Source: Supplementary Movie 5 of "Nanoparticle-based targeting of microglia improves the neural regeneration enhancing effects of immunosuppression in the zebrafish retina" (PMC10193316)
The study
The authors kill rod photoreceptors in living zebrafish larvae by giving the prodrug metronidazole (Mtz) to fish whose rods express nitroreductase, an enzyme that makes Mtz toxic. They study microglia/macrophages and retinal regeneration, and test the immunosuppressant dexamethasone, free or attached to dendrimer nanoparticles.

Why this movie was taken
It is a control for the drug itself. The larva carries only the transgene labelling microglia/macrophages, without the nitroreductase rod transgene, and is treated with Mtz, so rods are not ablated. Cyan shows the labelled microglia/macrophages; the grey background appears to be transmitted light (not stated). The exact reporter line, larval age and Mtz dose are not given for this movie. It is an intravital confocal time-lapse of one eye region in a single panel, begun immediately after Mtz exposure. The printed clock runs from 0 to about 12 h over 145 frames, about 5 min apart. Scale bar 50 µm.

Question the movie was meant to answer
What shapes and movements do microglia/macrophages show in an Mtz-treated larva whose rods are not ablated?

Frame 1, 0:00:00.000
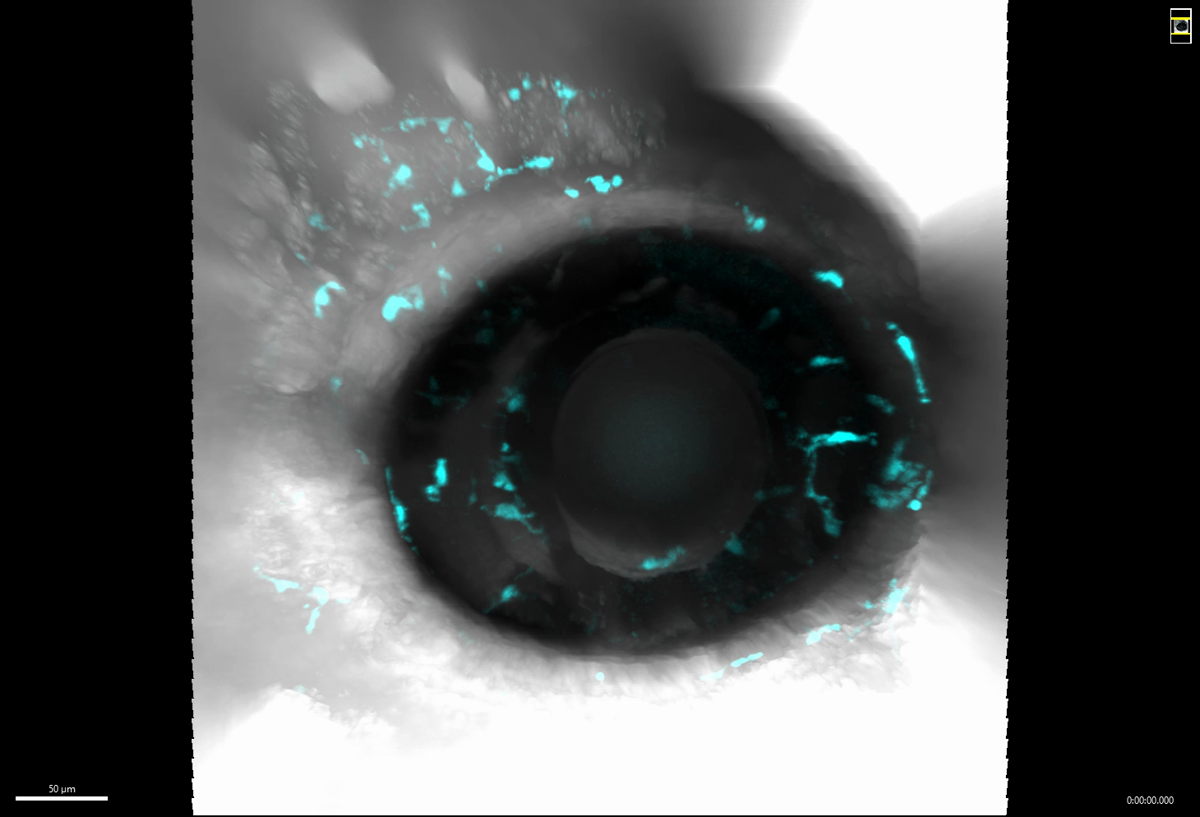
Microglia and macrophages, the phagocytes that patrol and clear debris from neural tissue and its surroundings, are the labelled cells in and around this living larval eye. Resident microglia generally keep branched processes that extend and retract to sample neighbouring neurons. When neurons die, they commonly retract these branches, round up, migrate to the dying cells and engulf them. Here the rods lack nitroreductase, so they should not convert metronidazole into its toxic form. The movie therefore asks whether the drug, or the imaging itself, stirs these cells without rod death.

At the start of exposure, the population is sparse and mixed in shape. Around the lens, several cells within the eye's outline are elongated or branched. One spans roughly 45 µm from body to process tip, where it seems to touch a compact neighbour, which fits surveying microglia. Others are more compact, so shape alone does not show that every cell is resting. Thin cells lie along the eye's margin, and one stretch of it already holds a diffuse, crowded group. These are probably macrophages following tissue borders or the ring-shaped vessel known on the zebrafish eye surface [PMC4406013]. Both rounded and branched cells occupy the tissue outside the eye. The reporter does not separate microglia from macrophages, and if this view is a depth projection, as it appears, some cells over the eye may lie in front of the retina. Apart from the marginal group, the cells are scattered; this is the baseline for judging movement.

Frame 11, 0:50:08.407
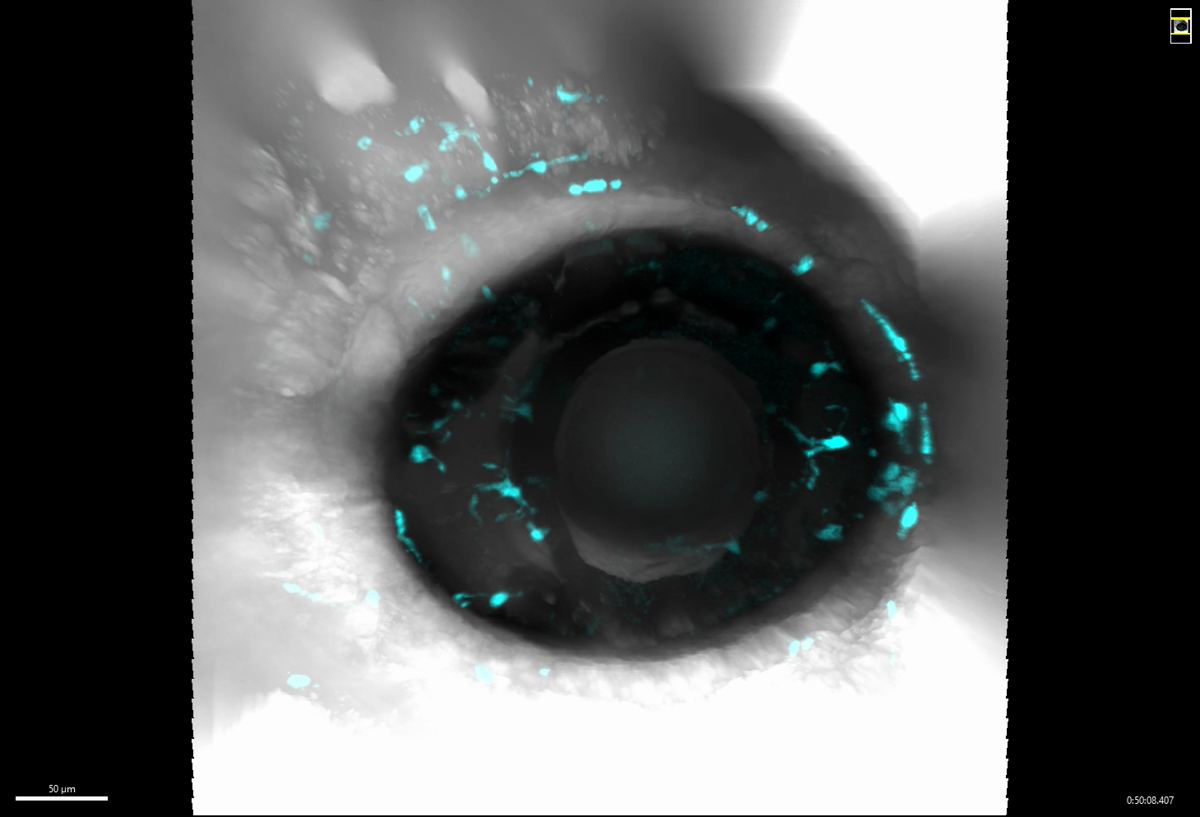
Over the first 50 minutes the labelled cells are active without gathering, and two behaviours separate. Beside the lens, on the side of the crowded marginal group, a branched cell keeps its body almost in place while its processes shorten and rearrange. Across the lens, another cell extends several fine branches, so retraction is not a population-wide switch. This fits surveillance by resident microglia, with actin probably driving the branch turnover.

Along the eye's margin, a compact cell moves much faster: between about 15 and 40 minutes it travels some 80 µm around the rim, roughly 3 µm/min, passes alongside the elongated cells there and lies against the crowded group by 0:50. That is a migrating macrophage's pace, probably along a vessel or tissue border rather than into the retina. Meanwhile a bright body within that group shifts to its far edge, so cells come and go there. Two bright cells outside the eye also leave their starting places.

This basal motility shows no sign of a shared target such as dying rods, though without an untreated fish a mild drug effect remains possible.

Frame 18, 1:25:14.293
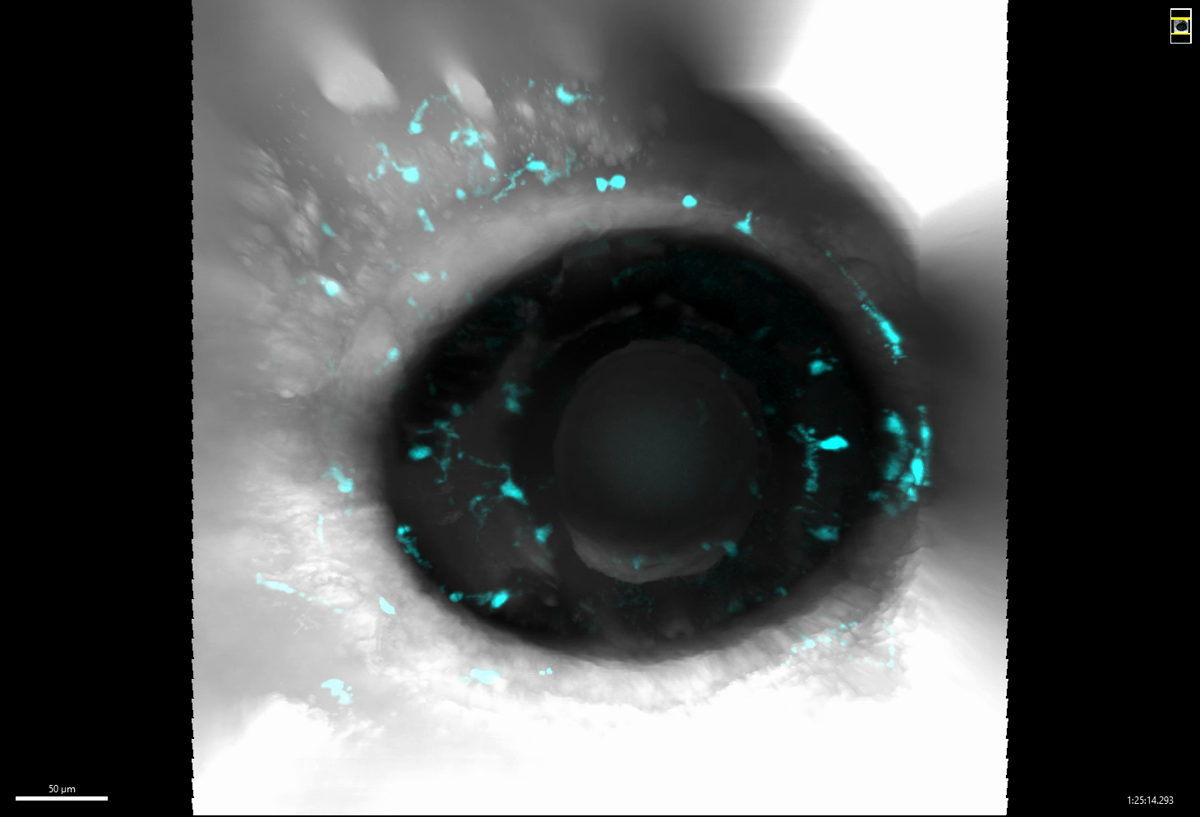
Migratory and surveying behaviours continue side by side, again without convergence on a layer of the retina. Along the eye's margin, a compact cell moves toward a beaded neighbour, and by about 1:10 to 1:15 the two touch or overlap before separating. One cell then continues along the same curved path as a compact body while the other stays near the meeting point with short processes. If the newcomer passed its neighbour, it covered about 70 µm in 35 minutes, roughly 2 µm/min, though the two could have swapped roles. This fits macrophages crawling along a shared vessel or tissue border; nothing shows engulfment.

Within the eye's outline, branched cells hold their bodies nearly still while their processes remodel. One across the lens extends a fine process toward a neighbour, and another, beside the lens on the side of the crowded marginal group, keeps branches beside a compact body. Actin-driven sampling probably underlies this turnover. A compact body therefore does not mean full retraction here, and no population-wide switch to a phagocytic shape is evident after 85 minutes.

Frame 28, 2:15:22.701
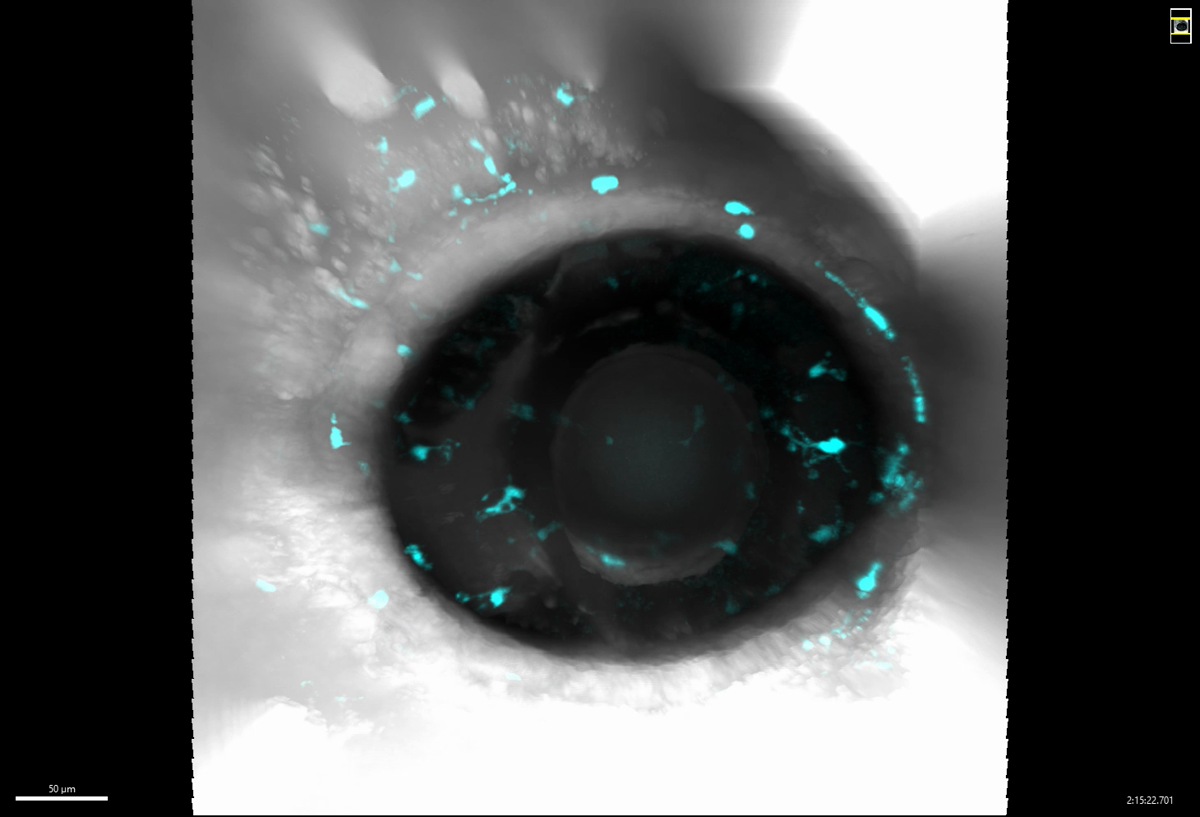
Macrophage-like cells along the eye's margin now move in opposite directions, stop and restart, which argues against one attractant drawing them all. One leaves the cluster at the rim and travels about 45 µm in the first 15 minutes, roughly 3 µm/min, then slows near the new site. Another appears beside the elongated rim cell by 1:35, lingers for about 30 minutes, then probably moves back along the rim after 2:05 to lie next to a cell approaching from the other side. They could be touching or only overlapping in depth. This stop-and-go crawling fits patrolling along a vessel or tissue border, while the elongated rim cell stays put.

Within the eye's outline, likely microglia stay anchored and rework their branches. One beside the lens loses much of a long side branch but fans fine processes elsewhere; across the lens, the process reaching toward a neighbour is gone while its body remains. A beaded cell near the margin becomes more compact, but others remain branched, so this looks local. No gathering suggestive of rod clearance appears by 2:15.

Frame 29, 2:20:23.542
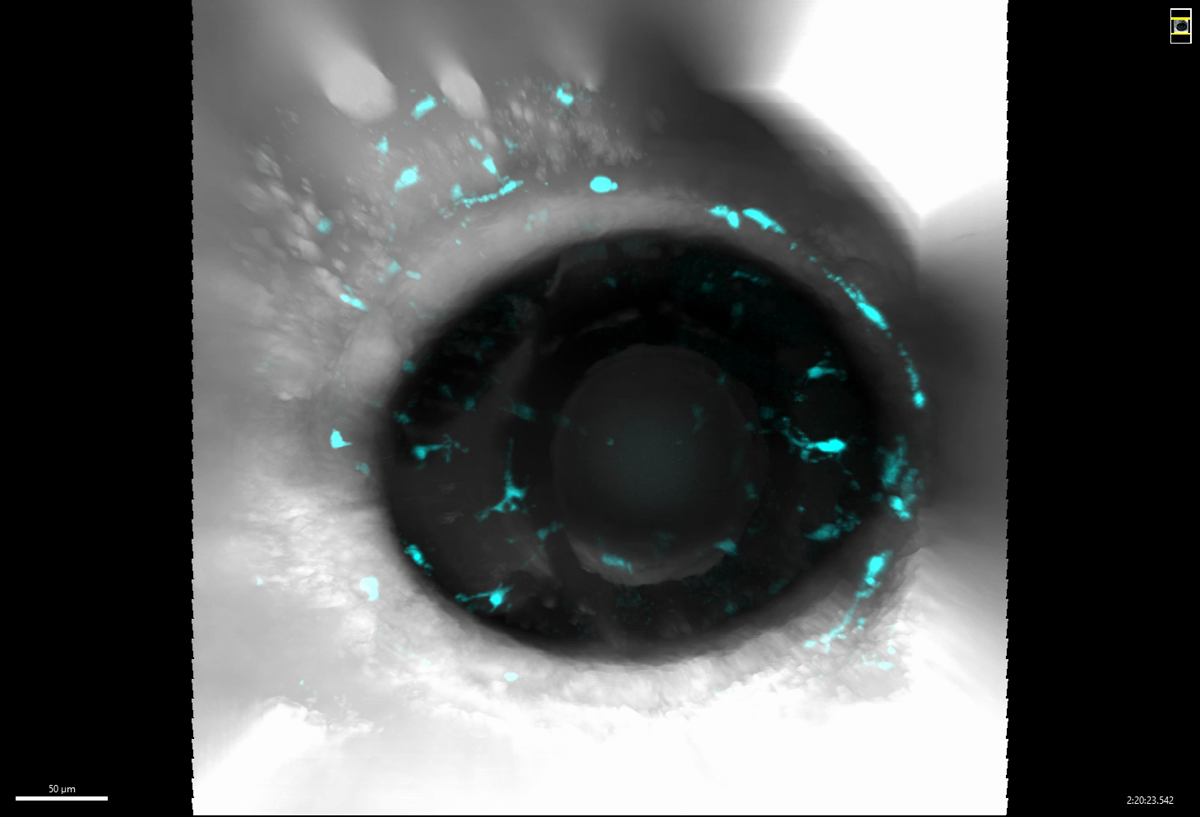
Within five minutes, a likely microglia across the lens sends out a new, nearly straight process about 25 µm long while its body barely moves. That is roughly 5 µm/min, a pace that fits actin-driven probing by a surveying cell. The branched cell beside the lens, on the side of the crowded marginal group, keeps its branches, so the two cells remodel independently.

Along the eye's margin, the two macrophage-like cells that lay together have drawn apart, with centres about 20 µm from each other, and both have lengthened along the rim. The close apposition was therefore brief and left no visible engulfment or fusion, though which cell went which way is unclear. Farther round the rim, another cell shifts slightly and now appears joined to a beaded tail, either its own trailing process or a neighbour's.

Outside the eye, one cell loses its thin projection and becomes compact, while another fades to a small spot, perhaps by leaving the imaged depth. These changes remain local, with no shared direction toward the retina.

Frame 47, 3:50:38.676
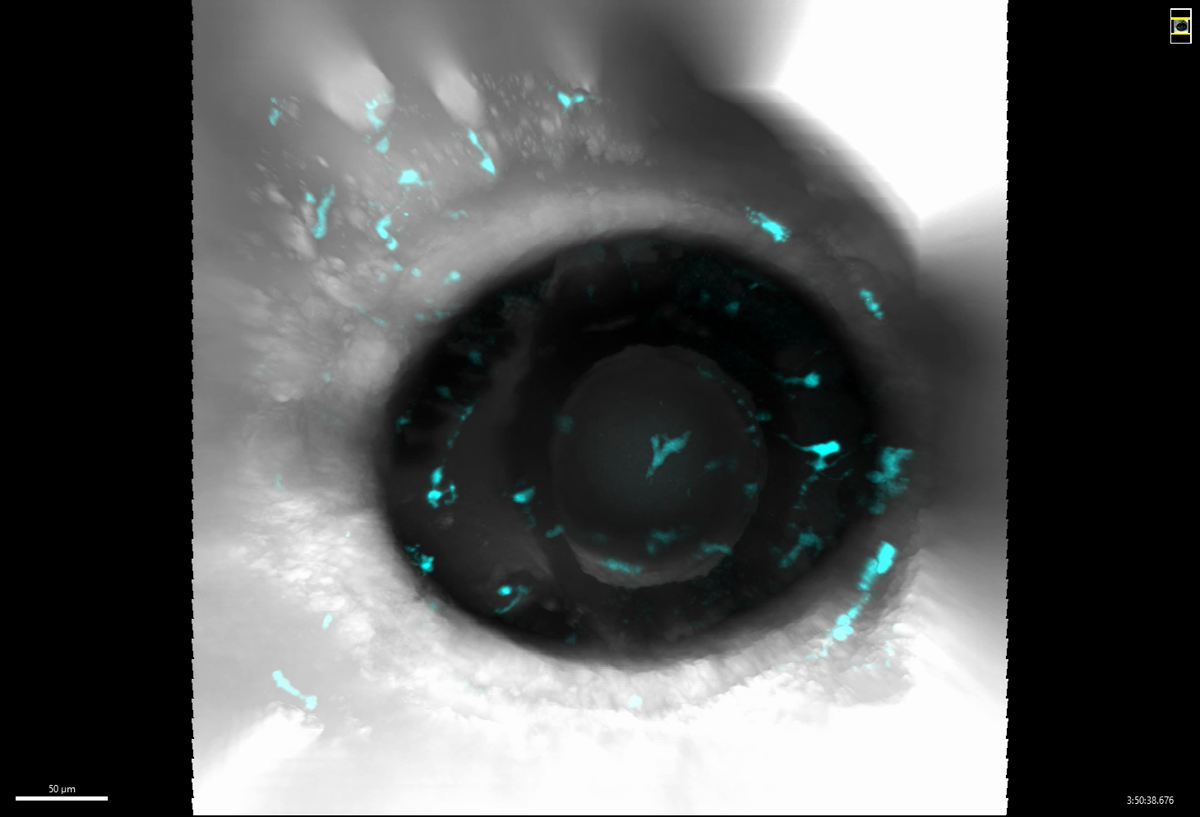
Macrophage-like cells along the eye's margin meet again and disperse. The two that had separated move onto the elongated rim cell, crowd with it by about 3:05, then spread apart. A compact cell emerges beside this cluster by 3:10 and moves along the rim at 4 to 5 µm/min until 3:20. After a pause it reaches the crowded group by 3:40, where it can no longer be told apart by 3:50. Only two short cells remain on the stretch it left, so the elongated cell was not a permanent fixture as it had seemed. Another compact cell creeps about 45 µm toward them, then fades by 3:40, probably by leaving the imaged depth.

A cell over the lens, a barely detectable streak since about 1:30, lengthens and brightens abruptly between 3:05 and 3:15, then branches by 3:20 and brightens further. It probably extends into better view from another depth; whether it lies in front of or behind the lens is unresolved. Across the lens, the likely microglia that extended the straight process has withdrawn it by 2:35 and become compact, and a neighbour shifts roughly 20 µm. Beside the lens, near the crowded group, branches persist, so retraction remains local, with no rod-directed gathering.

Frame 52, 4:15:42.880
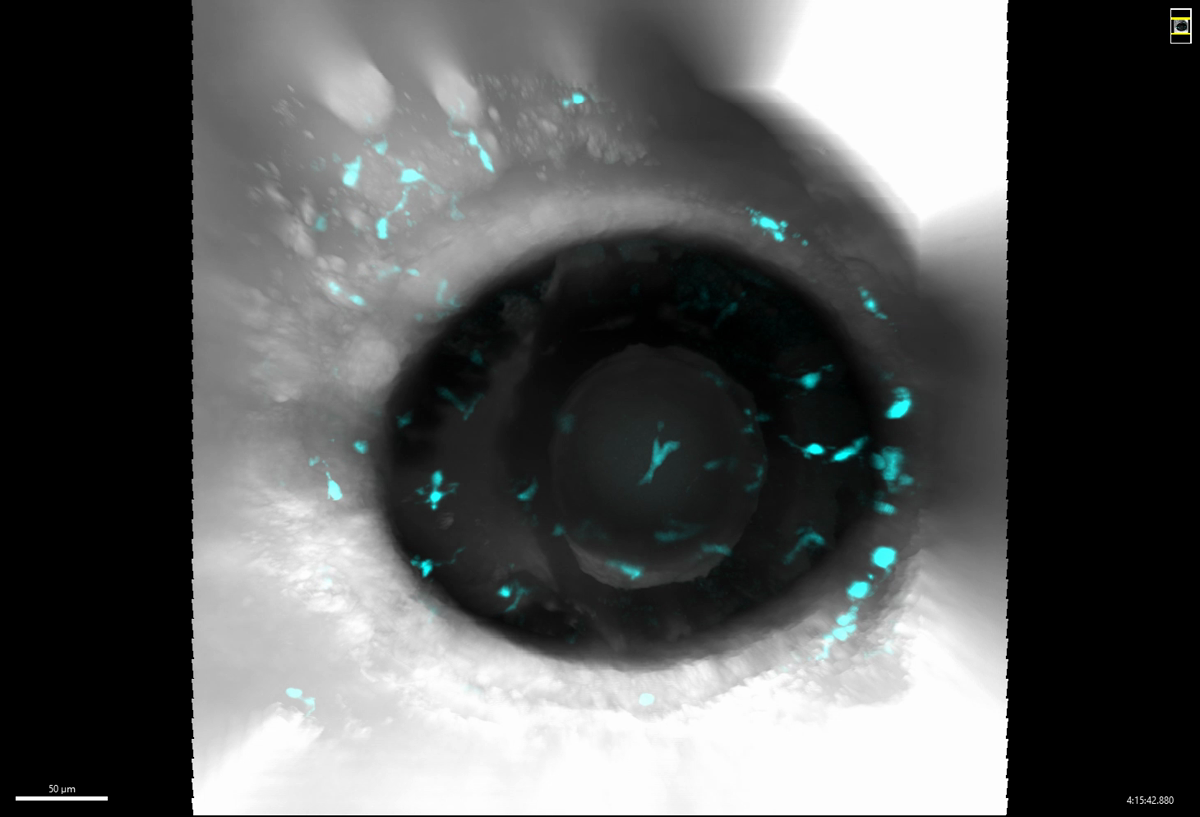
Macrophage-like cells on the eye's margin change from an elongated chain to rounder bodies over these 25 minutes. Two small bodies at one end merge into a larger one by 4:10, so they may be lobes of one cell squeezing and rounding up, or two cells now overlapping. Rounding can accompany changes in adhesion and cortical tension during crawling, and does not by itself show phagocytosis. Farther along the rim, beyond the crowded group, a bright cell appears between 4:10 and 4:15, by rapid crawling or entry from another depth.

Beside the lens, a bright branched cell first shows a second lobe toward the margin, then resolves into two bodies about 20 µm apart. A neighbouring beaded strand disappears meanwhile, so a neighbour was probably drawing itself in and moving alongside, though division is possible. The cell over the lens and several branched cells stay anchored. Outside the eye, cells also rearrange, but no rod-directed gathering appears.

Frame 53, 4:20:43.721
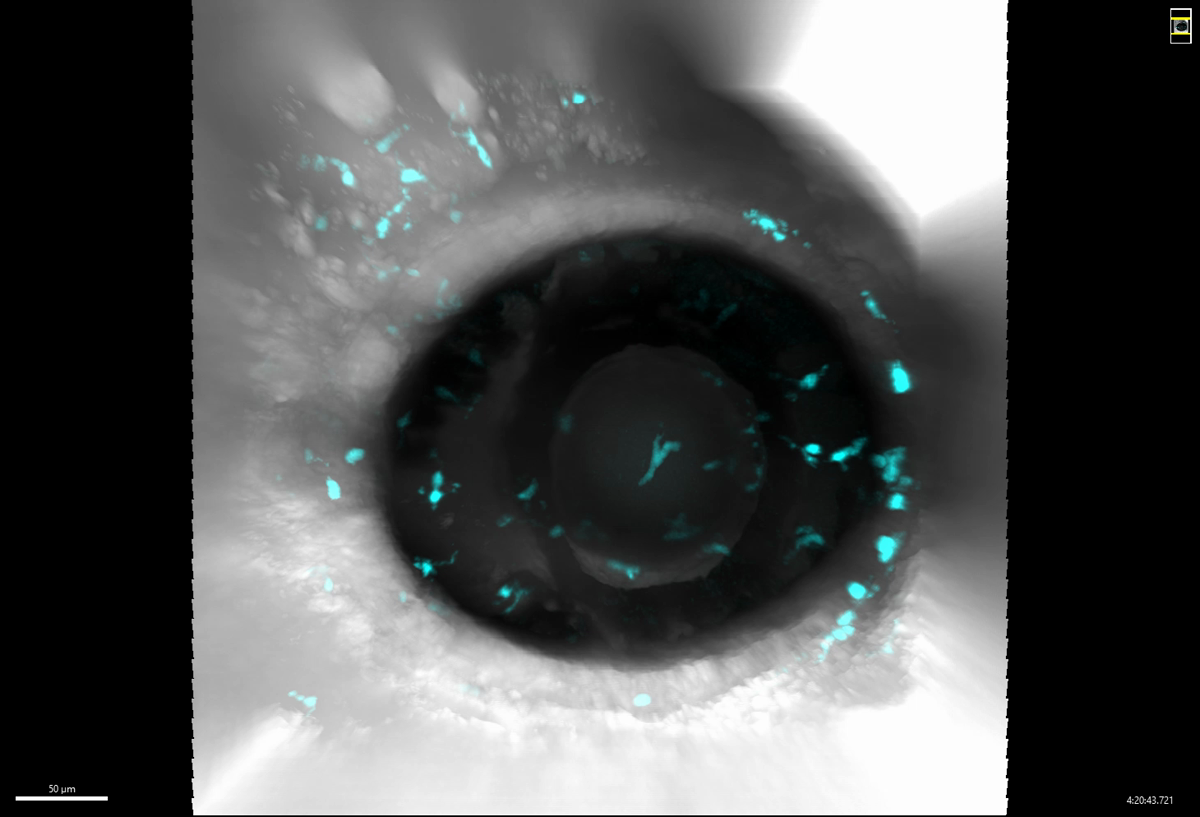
One macrophage-like cell keeps crawling along the eye's margin while its neighbours mostly hold position, so these cells are not migrating as a group. The bright cell that had just appeared on the rim advances about 14 µm in five minutes, roughly 3 µm/min, and lengthens along its path, away from the rounded cells. One of those becomes lobed and shifts only about 5 µm, probably through cortical contraction and protrusion, while the next stays round. A dim body between them and the crawling cell becomes brighter and more compact, perhaps by rounding up or entering the imaged depth.

Beside the lens, the two recently resolved bodies stay separate, and each now puts out a short side process. This supports two neighbouring likely microglia but does not exclude division. The cell over the lens barely changes. Outside the eye, one compact cell extends a curved tail and another loses a thin projection. With rods spared, remodelling remains local and varied.

